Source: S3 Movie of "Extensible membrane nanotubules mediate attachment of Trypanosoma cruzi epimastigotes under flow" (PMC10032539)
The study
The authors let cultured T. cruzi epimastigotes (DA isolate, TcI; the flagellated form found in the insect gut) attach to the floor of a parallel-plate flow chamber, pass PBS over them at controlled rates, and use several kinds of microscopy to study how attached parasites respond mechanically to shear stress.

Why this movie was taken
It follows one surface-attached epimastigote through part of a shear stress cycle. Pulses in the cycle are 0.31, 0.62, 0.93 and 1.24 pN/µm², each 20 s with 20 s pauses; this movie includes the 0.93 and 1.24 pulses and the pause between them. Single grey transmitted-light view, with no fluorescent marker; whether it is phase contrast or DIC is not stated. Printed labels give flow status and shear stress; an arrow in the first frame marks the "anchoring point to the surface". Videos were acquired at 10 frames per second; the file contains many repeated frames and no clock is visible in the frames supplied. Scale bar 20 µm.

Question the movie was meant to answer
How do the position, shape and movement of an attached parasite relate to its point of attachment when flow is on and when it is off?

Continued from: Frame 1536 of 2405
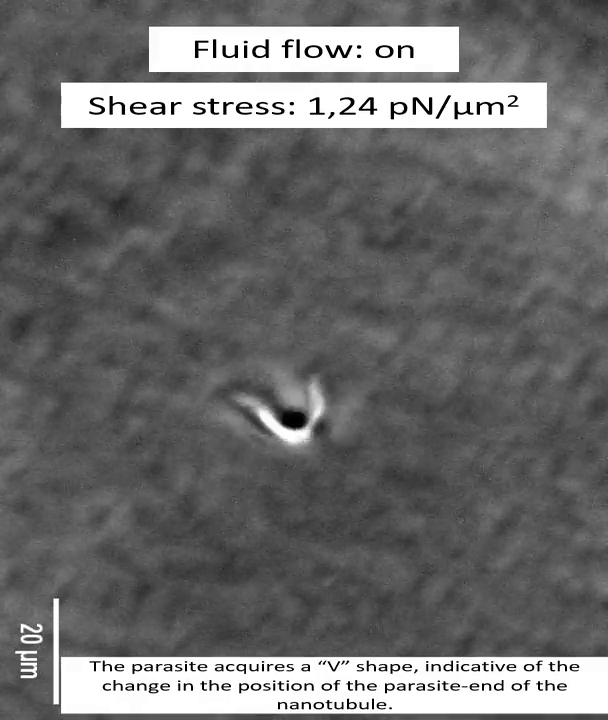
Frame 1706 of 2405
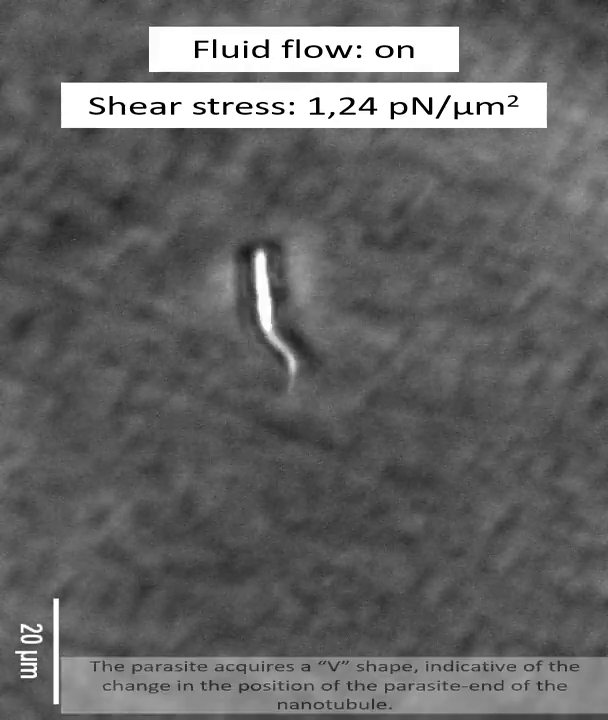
The hold on the parasite probably shifts from near the flagellar pocket toward the flagellar tip while flow stays on, so the V opens out. At first the apex keeps its downstream position within about 3 µm, so the earlier creep has stalled and drag is roughly balanced by tension in the link. The flagellum still beats there: the V closes into a hairpin with a small loop at its bend, then reopens, and the body swings some 30–40° about the apex.

The apex then yields about 6 µm downstream. Finally the body moves a further 17 µm or so and lines up with the flow, the flagellum extending upstream with its tip only about 5 µm from the former apex. A shift of roughly one flagellar length fits the nanotubule's cell end sliding along the flagellar membrane, or a pocket-side contact releasing and loading one near the tip. Detachment followed by upstream-facing swimming is not yet excluded.

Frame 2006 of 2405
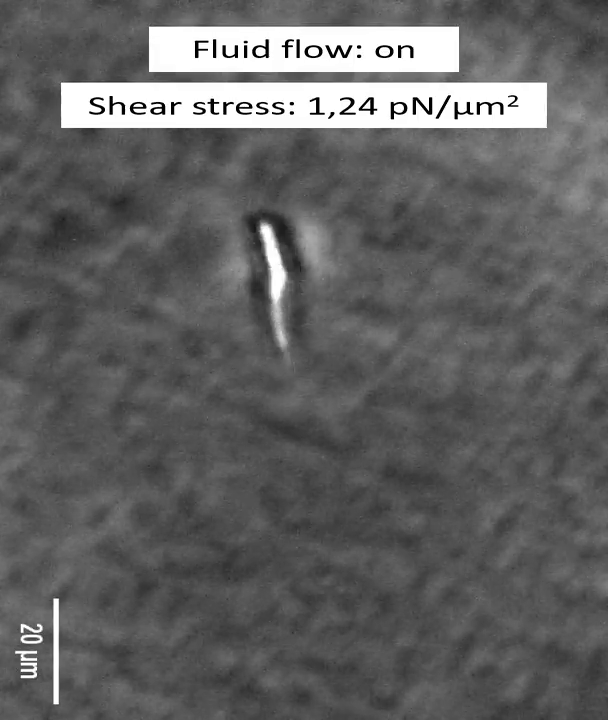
The parasite now hangs almost stationary in the 1.24 pN/µm² flow, held from its flagellar end, with drag probably close to balanced by tension in the unseen nanotubule. The whole cell moves only about 5 µm farther downstream, in small steps separated by a pause, and its visible length stays about 26–27 µm. The slight yielding is therefore outside the visible cell, probably from the nanotubule extending or its contact slipping, although changes in flagellar thrust could shift the balance too.

The flagellum stays upstream and the V does not return, supporting my view that the hold moved toward the flagellar tip. Bends still alternate, with the body tilting some 20–25° to either side before the cell ends nearly straight, so the flagellum beats within the aligned posture. Free swimming that matched the flow throughout these changes of shape is now unlikely, which weakens the detachment alternative. Recoil toward the anchoring region after flow stops would test whether the link still stores tension.

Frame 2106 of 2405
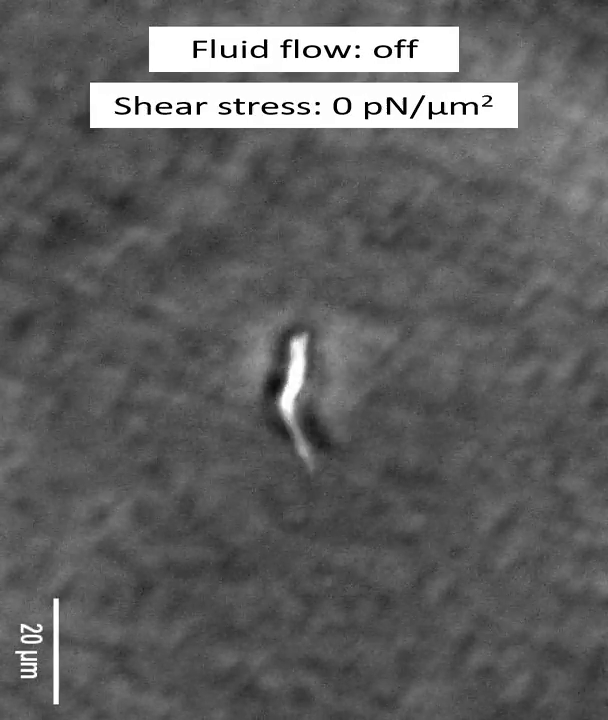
The parasite springs back upstream as the 1.24 pN/µm² pulse ends, so the link to the floor has probably survived and was storing tension. At first the cell hangs still within about 1 µm while its flagellum bends from side to side, then slips 2–3 µm upstream and partly back, so beating alone was barely moving it against drag. It then moves back flagellum first in one rapid run, about 15 µm while flow is still labelled on and about 22 µm by the first flow-off view, still well short of its pre-pulse position.

The run is continuous across the label change and starts about two-thirds of a second before it, as the recoil after the 0.93 pulse also did. Flow had therefore probably already stopped when the label changed. A stretched nanotubule retracting once drag is removed fits this speed of some 25–30 µm per second, though flagellum-first swimming and backflow could add to it. Both ends move together and visible length stays about 26 µm, so the recoil is again outside the stiff body. The flagellum leads throughout, consistent with a hold near its tip, and detachment becomes less likely still.

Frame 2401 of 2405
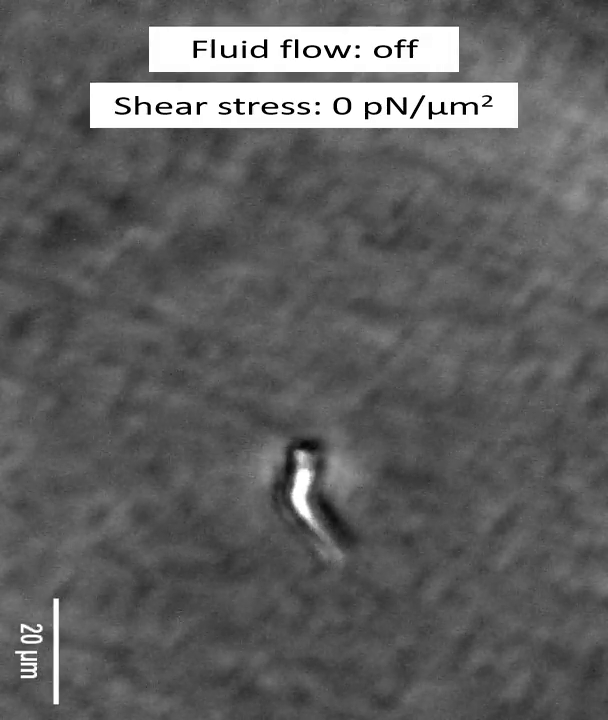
The parasite completes most of its recoil early and then only creeps on, as expected of a stretched nanotubule that loses tension as it shortens against viscous drag. In still fluid the posterior end first returns up to about 18 µm and the visible flagellar end about 10 µm, with a brief fold of the flagellum exaggerating the posterior's return. After that the whole cell drifts only a few micrometres more, giving a further return of about 18–20 µm. This slowing contrasts with the late speed-up in the earlier pause, so elastic recoil probably dominates here, although flagellum-first swimming and fading backflow could still contribute.

The flagellum keeps leading, changing from a hook to a gentler curve, then reversing its bend. It often shows one crisp outline and at one stage keeps nearly the same curve for over two seconds, so the fast, blurred beat of the earlier pause has not fully returned. The body rocks by up to about 45° without the sustained rotation seen then. That could mean a hold near the flagellar tip, or simply too weak a beat to drive turning.

The flagellar end has recovered about 37 µm in all, roughly what the hold yielded under flow. Full recovery, and the nanotubule itself, remain unseen.

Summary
The attached epimastigote behaved like a beating cell on a compliant, invisible leash, probably a membrane nanotubule. Abrupt responses recur about every 600 frames, matching the 20 s steps, so roughly 30 file frames make one second. They miss the printed labels by up to about 0.8 s: the label comes late at three transitions and early at the start of the 1.24 pulse.

Without flow (1–281), its flagellum thrashed, then beat fast near the marked anchor and swung the body. At 0.93 pN/µm² (about 286–881), drag turned the cell and carried it about 18 µm downstream, posterior first, until it held. After flow stopped (881–1111), it returned flagellum first, probably by recoil plus swimming. It then turned about its anterior end (1121–1481), including about 145° one way by 1321.

At 1.24, drag took hold at about 1485; the cell moved over 30 µm and folded into a V near the pocket (1536). It then opened and lay flagellum upstream (1706–2081), suggesting the hold moved toward the flagellar tip. It sprang back from about 2086. By 2401 its flagellar end lay within about 4 µm of its frame 1 position. Extended visible length mostly stayed about 25–28 µm, so the give lay outside the stiff body.

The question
The movie answers this partly. With flow on, the cell moved downstream of its anchoring region. Its shape fitted where the load seemed to act: a V when held near the pocket (1536), a nearly straight, flagellum-upstream posture when held near the tip (1706–2006). Beating continued but looked slower, with crisp outlines, and did not overcome drag; the authors report reduced beating during nanotubule extension in a companion movie.

With flow off, the cell returned (881–1111, 2086–2401). Its fast, blurred beat came back in the first pause, turning it about the pocket region (1121–1481), but only partly in the last.

A tiny spot stayed fixed at the anchoring point while the cell was away, perhaps the floor end of the link. The floor site may thus have stayed put while its contact on the cell changed. The link itself is not visible here, although filaments from the flagellum are visible in the companion movies, so its length and elasticity are inferred from one cell.

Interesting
1. The hold apparently moved by about one flagellar length while shear was constant (1536–1706), with the final opening taking about a second (1676–1706). The nanotubule's cell end may slide through fluid flagellar membrane, or one contact may release and load another. I am moderately confident of the shift, but not of its mechanism. Fast imaging of labelled membrane and flagellar base under flow could distinguish them.

2. The body turned mainly one way during the pause, about 145° and then 50°, at a fairly steady pace between slower stretches. This suggests an asymmetric beat acting against a loose pivot; in *Leishmania*, an asymmetric base-to-tip beat rotates the cell (PMC7595685). I am confident of the turning, less so of its cause. High-speed waveform imaging of many cells, and beat-impaired mutants, would test it.

3. The flagellar end stood about 21 µm from the anchor under 0.93 and about 41 µm under 1.24, and the first second of recoil was faster after the larger extension (about 26 against 14 µm per second). That fits a more stretched elastic link. The first return also sped up late, perhaps by swimming. Confidence is low, because backflow is unmeasured. Tracking beads alongside beating and reversibly immobilised parasites would separate backflow, thrust and recoil.

